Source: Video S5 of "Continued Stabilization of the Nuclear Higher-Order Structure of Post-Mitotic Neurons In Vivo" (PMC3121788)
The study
The authors compare the higher-order structure of the nucleus, meaning supercoiled DNA loops anchored to a protein-rich nuclear matrix (NM), in cortical neurons of rats of different post-natal ages, with hepatocytes as a comparison. They work on nucleoids: cells or nuclei lysed with detergent and high salt, which removes histones and leaves naked DNA loops attached to the NM.

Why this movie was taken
It is one of a set of halo-assay clips of neuron and hepatocyte nucleoids at 0, 7, 80 and 540 days after birth. This one shows a single nucleoid from a hepatocyte of a newborn (P0) male Wistar rat, on a slide with 80 µg/ml ethidium bromide. The dye gives the red-orange fluorescence and reports DNA; it also intercalates and puts unwinding stress on the loops and their anchorage. The NM has no separate label. Single-panel epifluorescence, 30 frames taken at the shortest possible interval; no clock is printed (the paper gives 30 s for the matching neuron clips). Scale bar 5 µm, printed in the first frame.

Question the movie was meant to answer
How do the DNA and the overall shape of this nucleoid respond over time to a high concentration of ethidium bromide?

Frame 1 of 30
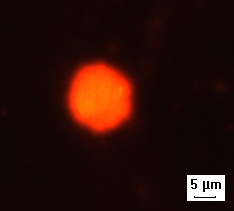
The subject is what remains of a newborn rat hepatocyte nucleus once detergent and high salt have removed its membranes and histones: naked DNA loops anchored at their bases to a protein nuclear matrix. Because both ends of each loop are held, the loop cannot rotate freely and keeps its negative supercoiling. Ethidium slides between base pairs and unwinds the helix. Other work leads to two expectations. In nucleoid sizing by flow cytometry, about 10 µg/ml relaxes the loops, while 50 µg/ml rewinds intact ones and shrinks the nucleoid (PMC1977490). In rat hepatocyte halo assays, ethidium acts as a lever that unwinds and spreads the loops into a halo around the matrix, and the rotating, expanding DNA tears at its anchors (PMC2806039). Imaging light also makes ethidium break DNA strands in such halos (PMC5526987). The experiment therefore tests whether the matrix holds while its loops spread.

At this moment the DNA is still one compact, dye-loaded body about 14–15 µm across, with a slightly angular outline and only a thin, soft fringe, part of which is out-of-focus glow. With no broad halo distinct from a core, the loops are probably wound tightly against the matrix, although the unlabelled matrix boundary cannot be seen. The fairly even signal shows no internal gaps, so the nucleoid appears intact.

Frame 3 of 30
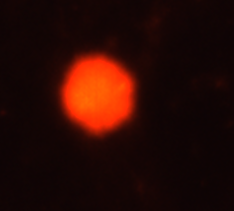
The nucleoid is swelling as a whole: its DNA body widens from about 14–15 µm to 16–18 µm, through an intermediate size and by a similar amount on all sides once a small drift shared with the surrounding specks is allowed for. The angular outline and an internal bright streak are still recognisable, so the DNA seems to expand as a connected network rather than shed a separate halo. Its ethidium signal dims at each point while the total stays about the same, so the same DNA is filling more space and bleaching contributes little.

Net expansion is the opposite of what intact loops rewound by positive supercoiling should do, but it fits loops unwinding and spreading as in other halo assays. The loops may be pushing against their anchors, illuminated ethidium may be nicking them so that they spread, or the strained matrix may be yielding and carrying its attached DNA outward. The coherent swelling hints at a yielding matrix, but without a matrix label these cannot be separated. The edge is softer, partly perhaps from defocus, but no gap or detached DNA appears, so the structure is stretching without visible breakage.

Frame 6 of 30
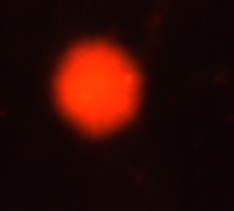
The nucleoid keeps swelling steadily, its DNA now spanning roughly 19–22 µm, with no sudden jump that would suggest a burst. The expansion reaches deep inside: the bright streak and the dense DNA patch across the body from it move apart by about 14%, against nearly 20% for the outline. Unwinding of only the outermost loops would have left these internal landmarks in place, so a matrix that is itself giving way under torsion and carrying its DNA along is likely, although loops relaxing throughout the interior could push the landmarks apart too. The shortfall inside suggests that outer loops add some spreading of their own.

The streak–patch axis also turns by a few degrees, so the body is rotating slightly or yielding unevenly. The angular outline is rounding as the edge spreads into a softer, wider fringe, as expected if peripheral loops are loosening, though defocus may add to the blur. The ethidium signal dims inside while its total is unchanged, so this is dilution of the DNA. No tear or detached DNA is visible, so the network is yielding but still holding together.

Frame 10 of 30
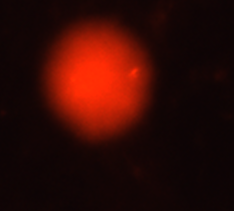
The nucleoid keeps swelling but begins to slow, gaining about 4% in spread per frame against about 6% before; its DNA now spans about 24–27 µm. Whatever restrained the loops is still giving way progressively. Its interior grades from a denser centre to a thinner periphery, with no sharp step between core and halo. This gradient was present earlier but hidden by saturation. The interior again lags: the streak and the dense patch separate by about 14% while the outline gains nearly a fifth, so outer DNA, with least surrounding it, is probably spreading fastest.

The bright streak rides outward about as far as the edge beyond it and hardly enlarges. It is probably a compact clump or fold embedded in the network that resists the swelling, although debris stuck to it is possible; it stands out as the DNA around it thins, perhaps helped by focus.

Expansion looks lopsided, because one pole scarcely moves while the opposite one advances. Several surrounding specks shift the same way by up to about 2 µm, so drift explains much of this, and adhesion to the glass is only a possible addition. A yielding matrix and nicked, relaxing loops both remain plausible, and no tear or detached DNA is visible.

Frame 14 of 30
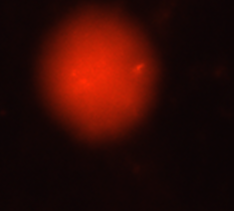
The nucleoid is still expanding, its DNA now spanning about 27–31 µm, but the gain is roughly a tenth, smaller than over the preceding interval. The torsion driving the swelling may be running down, or the remaining network may resist more, although the faint edge makes the size less certain.

The interior still lags behind the outline: the bright streak and a small DNA clump across the centre separate by only about 6%. Both have slowed since the previous interval, so peripheral loops, probably nicked and relaxing, continue to spread beyond what general yielding of the matrix provides.

As the central ethidium signal falls, this clump and a neighbouring dense patch stand out. The clump was already faintly visible, so thinning of the surrounding DNA and loss of saturation have unmasked it; the total signal is still essentially unchanged, which leaves little room for bleaching. They could be tangled or tightly matrix-bound DNA that resists dispersal, possibly near nucleolar remnants. They remain embedded in continuous DNA, with no visible rupture.

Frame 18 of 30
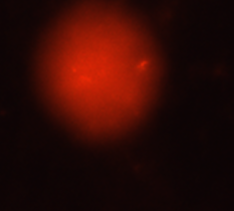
The nucleoid is still swelling, but more slowly: its width grows by roughly 5%, about half the previous gain, to around 29 µm. Whatever drives the swelling is running down or meeting more resistance. One pole now reaches beyond the field, so total length is no longer measurable.

The interior is still yielding at almost its previous pace, as the streak and the small clump separate by nearly 6% and the streak and the dense patch by about 7%. The interior therefore now keeps up with the outline, so this interval gives no support to peripheral loops outpacing the matrix. Both landmarks shift away from the nearly stationary pole by about twice as much as the background specks do. Drift therefore explains about half of the shift, and lopsided expansion, perhaps from a side stuck to the glass, may explain the rest.

Ethidium signal falls further at the centre while its total drops by only about 1%, so dilution dominates. The clump stays compact and the neighbouring dense patch now appears as a short strand, probably condensed or matrix-bound DNA resisting dispersal. No rupture is visible.

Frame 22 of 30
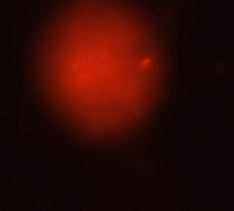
The nucleoid is still yielding, but its interior is slowing along with its outline: the streak and the small clump separate by only about 3%, against nearly 6% over the previous interval, in small increments. The diffuse outline also gains only about 3%, so core and periphery spread at similar rates. This fits a matrix still giving way with its DNA, but nicked loops relaxing throughout would look much the same. One pole remains almost stationary while neighbouring specks drift slightly toward the nucleoid, so this is weak evidence for adhesion there.

The small clump loses contrast and blurs into the surrounding DNA, while the streak stays sharp and takes on a hooked outline. Loss of focus across the whole nucleoid is therefore unlikely, but the clump may have moved to another depth as the structure deformed. Alternatively, this DNA is loosening, which would weaken the idea that it resists dispersal. Ethidium signal keeps falling at the centre, mainly through dilution; the small loss in total may be bleaching or DNA leaving the field. There is no visible rupture.

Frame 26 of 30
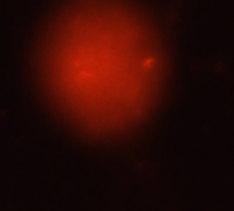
The nucleoid is nearing a plateau: the streak and the small clump separate by less than 2%, against roughly 3% over the previous interval, and the streak and the short strand by about the same small amount. The diffuse edge creeps outward by 1–2%. Most torsional strain has probably been released, through nicking of loops, yielding of the matrix or both, leaving a loosened network near mechanical balance. Both landmarks shift sideways together, slightly more than most of the background specks, so the loosened body may be sliding or still spreading lopsidedly.

The small clump sharpens again and the strand narrows, so my earlier suggestion that the clump was loosening looks wrong; a change of depth explains its blurring better. These remain condensed spots, probably tangled or matrix-bound DNA that resists dispersal. The central ethidium signal falls by about 5%, of which the slight remaining expansion accounts for perhaps half; bleaching and DNA leaving the field can supply the rest. The DNA remains continuous, without visible rupture.

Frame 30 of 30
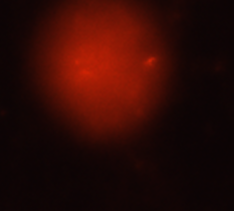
The nucleoid has almost stopped expanding, which supports a plateau: the streak and the small clump separate by only about 1–2%, and the diffuse outline gains little more than 1%. The interior landmarks still shift slightly toward the pole outside the field, a little more than the background specks do, while the opposite pole stays put. Slow drift with a little residual spreading explains this; adhesion at that pole is possible but not shown. The clump, strand and streak remain distinct, and their small changes in sharpness probably reflect depth. The slight further loss of central ethidium signal fits this last dilution plus a little bleaching or DNA leaving the field.

Over the movie, high ethidium roughly doubled this nucleoid's width without net recoil or visible fragments, and no compact core was left behind: the DNA thins smoothly from centre to edge. In the clips of a newborn neuron and a young adult hepatocyte at the same dose, a bright core persists while the halo spreads. The missing core suggests that this newborn matrix gave way. Other work reports that ethidium completely disintegrates the matrix of newborn hepatocytes, whereas young adult ones keep theirs (PMC2806039). This movie cannot distinguish disintegration from extreme stretching, and light-induced nicking may have helped; a matrix label or controls with different light exposure would be needed.

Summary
Negatively supercoiled DNA loops, stripped of histones, stay anchored to a protein nuclear matrix. Ethidium unwinds the helix, and the rotating, spreading loops pull on their anchors; at high dose, fully intact loops could instead rewind and contract. This newborn hepatocyte nucleoid swelled. Its DNA body grew from about 14–15 µm (frame 1) to 19–22 µm (frame 6) and 27–31 µm (frame 14), began slowing by frame 10, added a few per cent between frames 18 and 22 and only about 1% in the last interval. If the 30 s interval of the neuron clips applies, this took about 14.5 minutes, mostly within the first 7. Internal landmarks separated too, lagging behind the outline until frame 14 and then keeping pace, so the interior yielded as well as the periphery. The angular outline rounded into a diffuse edge. Local ethidium signal fell about fourfold while the total stayed nearly constant to frame 14 and fell by less than a tenth afterwards, so the dimming is mainly dilution of the same DNA. No detached pieces appeared, but no compact core remained. The likely causes are a matrix giving way under torsion and loops spreading, perhaps helped by light-induced breaks.

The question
High ethidium makes this nucleoid expand, roughly doubling its width, with rounding, a blurred edge and dilution of its DNA, then an approach to a plateau. The movie answers this descriptive question clearly: frames 1, 6 and 14 show the expansion, and frames 22 and 30 the slowing. No net recoil occurs. It answers only partly why. Companion clips at the same dose show a bright core persisting inside the halo in a newborn neuron and a young adult (P80) hepatocyte, and a lumpy core with separate dense bits in a P7 hepatocyte; here the DNA thins smoothly with no core. That fits the published report that the matrix disintegrates completely in newborn hepatocytes, fractures at P7 and survives in adults (PMC2806039). The matrix is unlabelled here, so its disintegration is inferred, and nicked loops could spread similarly. One nucleoid per age cannot establish an age effect. Final length is unmeasurable because one pole leaves the field.

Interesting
1. The interior expands less than the outline: the streak and the opposite dense patch separate about 1.6-fold, if the later strand is that patch, while the width grows about 1.9-fold. This suggests a yielding network plus extra spreading of outer loops (moderate confidence). Label lamins or other matrix proteins and track them with DNA, with and without pre-nicking.

2. Compact DNA spots persist in frames 14–30 while surrounding DNA thins. They could be tangled or tightly anchored DNA, perhaps near nucleolar remnants or surviving bits of matrix; debris is possible for the streak (low to moderate confidence). Use rDNA or centromere FISH and nucleolar antibodies.

3. The interior turns by about 10° between frames 3 and 30, mostly during the fast swelling, with little matching rotation among specks. This may reflect uneven yielding, released twist or rotation in a flow, and depth changes could mimic part of it (low confidence). Test with 3D tracking and pre-nicked nucleoids. Most specks also drift some 4–6 µm, largely in the direction the nucleoid's centre moves, so drift explains much of the lopsidedness and adhesion at one pole is not established.

